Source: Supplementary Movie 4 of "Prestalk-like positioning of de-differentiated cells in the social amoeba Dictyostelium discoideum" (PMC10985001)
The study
Starving cells gather and build fruiting bodies of spores and stalk. The authors mechanically dissociate slug-stage cells (laboratory strain AX4), feed some with bacteria for a few hours (refed, RF), mix them with cells that were not refed (NF), plate the mixture on agar without nutrients, and follow both during renewed development.

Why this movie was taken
It follows fruiting body formation in the RF3+NF mixture (RF cells fed for 3 h; standard mix RF:NF = 15:85). RF cells carry two markers of their original cell type: pspA-GFP (green, prespore) and ecmAO-RFP (magenta, prestalk). NF cells are unlabelled. Fluorescence is merged with bright field in a single panel. One image every 3 min; the printed clock (h:min) runs from 00:00 to 02:27. Scale bar 50 µm. The condition is taken from the caption and file order; the frames carry no condition label, and Movie 3 is the NF+NF control with the same frame interval.

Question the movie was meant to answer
Where do the labelled cells of each original type go as fruiting bodies form?

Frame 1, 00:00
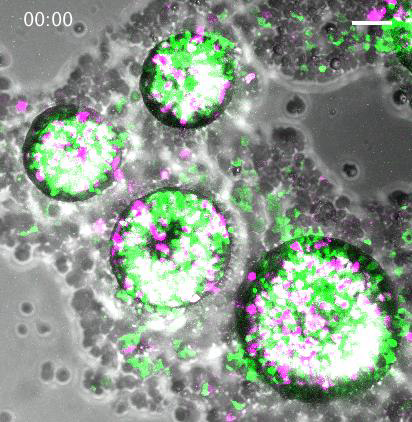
Starved Dictyostelium cells gather by chemotaxis to cAMP, pack into a mound, and normally sort into two populations. Prestalk cells collect in a tip that leads morphogenesis and die as vacuolated stalk, while prespore cells are lifted up and become spores. Here slug cells that had already begun these fates were separated, and a minority were refed for 3 h before being mixed with unfed neighbours. Feeding can push cells back toward growth, so the test is whether refed cells return to the region matching their former type or are placed differently. Because pspA-GFP and ecmAO-RFP mark that former type, a signal now need not mean a cell is currently prespore or prestalk.

The mixture has already re-aggregated: four compact mounds, about 120 to 220 µm across, sit among scattered cells that have not joined, with part of another mass at the field's edge. Inside the mounds, refed cells of both origins are interspersed, with no obvious segregation and no clear tip or stalk. Outside them, labelled cells are mostly of prespore origin, pspA-GFP covering several times the area of ecmAO-RFP, so some refed prespore cells lie on or beyond the mound edges from the start. The dark centre of one mound, with a few ecmAO-RFP cells beside it, could be a group of unlabelled cells, but may be only optical. White areas probably reflect bright-field overlay and overlapping depths, so they cannot be read as cells expressing both markers.

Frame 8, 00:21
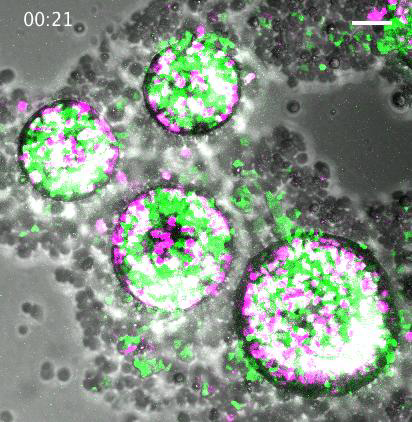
Refed cells of prestalk origin are beginning to sort out from those of prespore origin, toward both the centres and the margins of the mounds. In the mound with the dark centre, the few ecmAO-RFP cells become a cluster of several over about 20 min, while pspA-GFP cells stay mostly in the ring around it. A smaller RFP group also appears at the middle of the leftmost mound from about 00:12. The dark centre persists, so it is probably real and may hold unlabelled NF cells.

In normal mounds, stronger cAMP chemotaxis takes prestalk cells to the centre and top, where they form the tip, with differential adhesion contributing (PMC3783435). Some refed cells have probably kept or regained part of this behaviour. The cluster need not mark a tip, however: scattered cells on the agar are sharp in the same plane, so this view is near the mound base, where the stalk tube normally reaches the substratum (PMC2890595).

Sorting is incomplete. Many RFP cells now line the mound margins, and the largest mound remains mixed. Those marginal cells could be en route or held out of the centre, though the mounds also spread very slightly, and a shift in focus may reveal cells at the edge. No mound has visibly extended yet.

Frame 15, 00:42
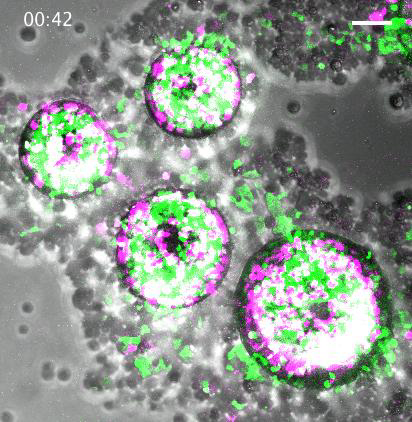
Each mound is opening a label-free core near the centre of its base, so refed cells are being kept out of, or displaced from, that spot. A label-free patch opens near the middle of the largest mound from about 00:30 and is distinct by 00:42, and smaller dark centres appear in the two upper mounds. These cores are probably unfed NF cells, which have no marker. They could be the base of a tip or an early stalk, although a gap out of focus could also look empty.

In the mound with the first dark centre, the ecmAO-RFP cells leave the centre itself but remain as a loose collar 10 to 20 µm from it, so the central sorting seen at 00:21 has not filled the core. In the largest mound, former prestalk cells instead form a fuller band near the margin, with former prespore cells both further in and outside the band.

The mounds also stop spreading and begin to draw in from about 00:33 to 00:36. The change is slight, but the uppermost mound now has a crescent of pspA-GFP cells beyond its rim. Mounds probably narrow as they rise, and some refed cells may be too weakly adhesive or cAMP-responsive to follow.

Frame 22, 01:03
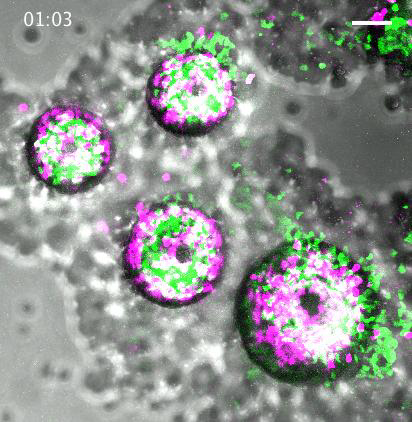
The mounds are drawing up into narrower, probably taller bodies around cores that exclude refed cells. The largest mound's core sharpens steadily from a vague grey patch into a round, dark, label-free centre about 25 µm wide, and all four mounds now have one. Because cores persist in every mound, chance gaps are unlikely. They are probably unfed NF cells, and their place near the mound base favours a stalk starting inside over a tip: in normal culmination the stalk tube elongates downward to the substratum (PMC2890595). No stalk wall is resolved. The ecmAO-RFP cells beside the cores remain a collar and do not fill them, so former prestalk identity is not giving refed cells obvious access to the centre.

The three smaller mounds narrow by roughly a tenth, and pspA-GFP cells stay behind as a crescent beside the uppermost mound and along one flank of the largest, possibly lagging at the base. The surrounding cells blur, so a change in focal plane may exaggerate the narrowing.

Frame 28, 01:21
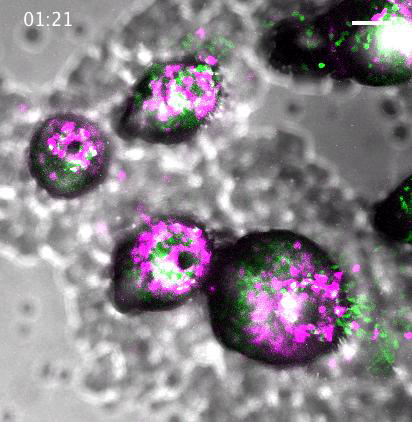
The mounds are now culminating: bodies with unlabelled fronts rise and lean out, while many refed cells remain at the rear and base. The mass at the field's upper edge goes first, pushing out a dark front from about 01:06. The uppermost mound follows with a dark, label-free bulge from about 01:12, and the mound beside the largest by 01:18. The largest shifts toward that neighbour and touches it by 01:21. The leading parts are probably NF cells, although height also blurs labels there.

On the trailing side of the largest mound, ecmAO-RFP and pspA-GFP cells look drawn out, with pspA-GFP cells still outside but dimming as the agar surface goes out of focus. In the leftmost mound, sharply focused refed cells shrink to a small, mostly RFP cluster around a dark core, within a wider, dimmer outline. Many former prespore cells have probably been lifted out of focus there, leaving former prestalk cells near the base.

The bulges emerge away from the cores, which strengthens the view that the cores are stalk bases seen end-on rather than tips. The largest mound's core blurs away, probably as the body tilts.

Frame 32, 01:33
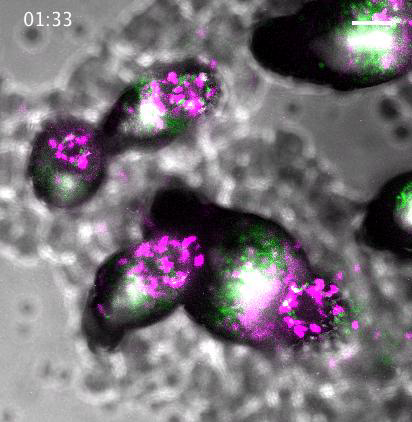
The rising bodies are now separating the two refed populations along their length: many former prespore cells go up with the body, while many former prestalk cells stay at the foot. In the largest body, sharply focused ecmAO-RFP cells form a ring around a dark centre at the trailing end, while most pspA-GFP signal lies farther forward and is blurred, as expected if those cells have been lifted. The smaller bodies show similar RFP-rich clusters behind a blurred mixed mass, so some former prestalk cells are carried up too. The ringed centre is probably the stalk base, and these RFP cells may be joining the basal disc. In normal culmination prestalk subtypes build that disc, pstB cells its outer part and pstAB cells its inner part (PMC3107940).

Label-free tips lengthen ahead of both populations. The largest body's emerges past its neighbour from about 01:27, and the uppermost body's reaches the leftmost. These are probably NF cells, though height could hide dim label.

The pspA-GFP cells outside have faded together with isolated RFP cells on the agar, so lost focus explains this at least as well as recruitment.

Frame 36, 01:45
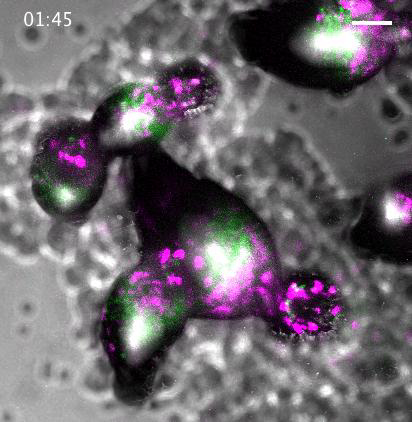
The fruiting bodies are lifting off their feet: the cell mass moves forward while a small basal group stays anchored. In the largest body, a waist opens between the mass and the ring of ecmAO-RFP cells, which hardly moves and becomes a separate disc about 80 µm wide. The uppermost body narrows similarly. This strengthens the basal-disc reading, with the dark centre probably the stalk foot, although no stalk is resolved.

Former prestalk cells split between two places. In the largest body's neighbour, the broad RFP cluster thins to a few sharp cells around a dark centre by 01:45, while others blur, probably as they are carried upward. Within the largest lifted mass, pspA-GFP signal lies toward the tip and RFP trails, perhaps in the lower cup beneath the prespore cells. In normal culmination, pstB cells supply both the lower cup and the outer basal disc (PMC3107940), so this split could be an ordinary prestalk behaviour.

The largest body's tip advances about 60 µm and remains almost label-free, so unfed cells probably still lead, though its height could hide dim signal.

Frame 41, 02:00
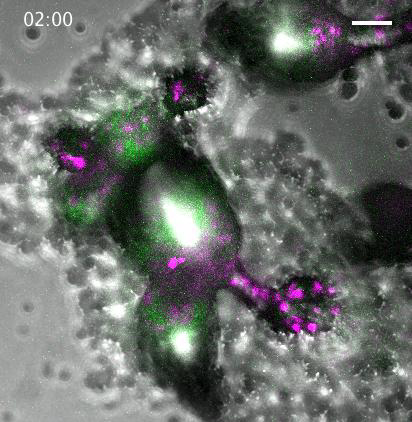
The fruiting bodies are now climbing away from their feet, and in the largest a stalk is resolved at last. Its waist draws out from about 01:54 into a neck roughly 30 µm wide and 60 µm long, joining the rising mass to the still-anchored disc. This supports reading the disc as the basal disc.

Former prestalk cells that filled the waist are strung along this neck. They may lie inside the stalk or cling to its outside, so refed cells may contribute to the lower stalk as well as the disc. The body at the upper field edge shows the same arrangement: RFP cells on its stalk and at the rear of its mass. The three smaller bodies leave only small RFP clusters at their feet.

Former prespore cells ride up in the masses as blurred pspA-GFP signal, probably in the future spore region. RFP in the masses fades too, but increasing height and a return of focus to the agar surface could explain much of that. The largest tip looks shorter, probably because it now points upward.

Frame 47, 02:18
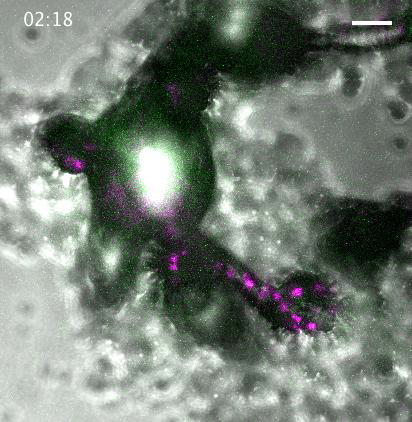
The largest fruiting body keeps climbing by lengthening its stalk. Its mass moves about 70 µm farther from the anchored disc, slowing from about 5 to under 4 µm/min in this view, perhaps because it increasingly rises out of the plane. The visible stalk roughly doubles to about 130 µm. In normal culmination, cells entering the stalk tube at the tip vacuolate and extend it upward.

The former prestalk cells on the lower stalk hardly move and appear left behind as the mass departs, while the newer upper stretch carries little ecmAO-RFP. This suggests they contribute mainly to the basal disc and lower stalk, with unfed cells probably building the rest, though defocus could hide label higher up. Dimming of some disc cells could likewise be defocus or early loss of cells.

RFP haze still trails the largest mass, consistent with a lower cup, but the uppermost body now overlaps it and may contribute signal. The smaller bodies' pspA-GFP fades as they rise or overlap neighbours, so it does not show loss of former prespore cells. Their small RFP feet stay put and in focus, even where the largest body passes across them, supporting anchorage and placing that body above the agar.

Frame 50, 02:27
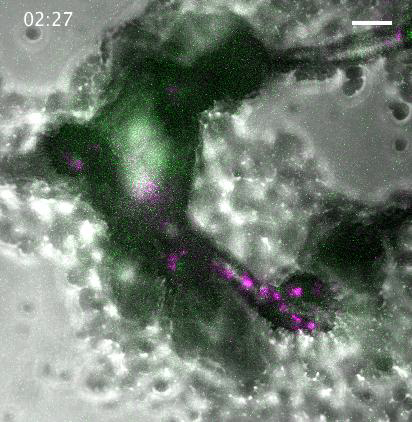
The fruiting bodies are still climbing as the movie ends, and the refed cells keep the same broad arrangement. The largest mass advances about 30 µm and its outline blurs and narrows, while the ecmAO-RFP cells on its disc and lower stalk stay in place, supporting anchorage and a fixed early stalk. The body entering from the upper edge exposes more stalk, with RFP mainly near its far end and little beside its mass.

In the largest mass, diffuse RFP contracts to a small patch that moves forward with the rear of the pspA-GFP region. That favours a lower cup carried with the spore mass, although overlap with the uppermost body still clouds it. The fading of the bright centre is a transmitted-light change and does not report loss of label.

Overall, former prespore cells mostly rise with the presumptive spore mass, while former prestalk cells favour disc, lower stalk and rear. Unfed cells probably form the tip. Final spore and stalk fates are not shown. Former prestalk cells also occupy the disc and rear of the mass in the NF+NF control, so those two positions alone do not show a refeeding effect.

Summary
Starving Dictyostelium cells gather into mounds, sort by cell type, then lift spores on a stalk. At 00:00 the mixture had already formed mounds in which refed cells of both origins were intermingled, with mostly pspA-GFP cells among those outside. By 00:42 to 01:03 each mound had a label-free core near its base, ecmAO-RFP cells had formed a band near the margin of the largest, and the mounds were drawing in. From about 01:06 to 01:18 bodies culminated, pushing out label-free tips probably made of unfed cells.

By 01:33 former prestalk cells ringed the foot, while many former prespore cells lay forward in the blurred, probably raised mass. A waist opened by 01:45, and a stalk joined the largest mass to its anchored disc by 02:00. That mass kept climbing to 02:27, leaving former prestalk cells on the disc and lower stalk. Tip-led stalk building is known from normal culmination; vacuolation and spore formation were not resolved here.

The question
The movie answers this partly. Refed former prespore cells mostly rise with the presumptive spore mass (01:33 to 02:27), though some stay outside early mounds. Refed former prestalk cells favour the basal disc and lower stalk (clearest at 02:00 and 02:27) and the rear of the mass, probably the lower cup. Neither population visibly enters the leading tip (01:33), so former prestalk cells do not simply regain the front.

The NF+NF control (Movie 3) narrows what may be due to refeeding. There, former prestalk cells also form a marginal band, a disc and a rear group, so these positions are not specific to refed cells. But some also sit just behind the tip, and the lower stalk is mostly bare. Increasing height blurs and dims label here, so tip, upper stalk and upper mass remain uncertain. Final fates are not shown, unlabelled cells are inferred to be NF, and each condition is one field.

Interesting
1. The label-free cores may be stalk feet set up long before a stalk shows. In the mound beside the largest, the core can be followed without a break from 00:36 to the dark centre ringed by RFP at its foot (01:27 to 01:33), and bulges emerge away from it. Normally the stalk tube grows down to the substratum (PMC2890595). In the other mounds the cores lie about 15 to 30 µm from the later feet, but mound centres can be as close, so confidence is moderate. Movie 3 shows no such discrete core. Labelling NF cells, cellulose staining and confocal stacks would test it.

2. Cells outside the mounds differ in origin. Here pspA-GFP covers about four to five times the area of ecmAO-RFP outside (00:00 to 00:42), whereas in Movie 3 the outside label is almost all RFP. Feeding may have weakened adhesion or cAMP response most in former prespore cells. Confidence is low to moderate: many were outside from the start, and late arrival would look similar. Tracking and cAMP chemotaxis assays would help.

3. Refed cells may be held away from the front. The largest body's front is label-free for roughly 70 to 140 µm (01:39), against about 40 µm in a control body of similar length (01:45), where former prestalk cells lie just behind the tip, probably in the future upper cup. Refed prestalk cells instead stud the lower stalk. Confidence is low to moderate, because this body rises out of focus while the control runs along the agar. Confocal stacks of matched stages would settle it.

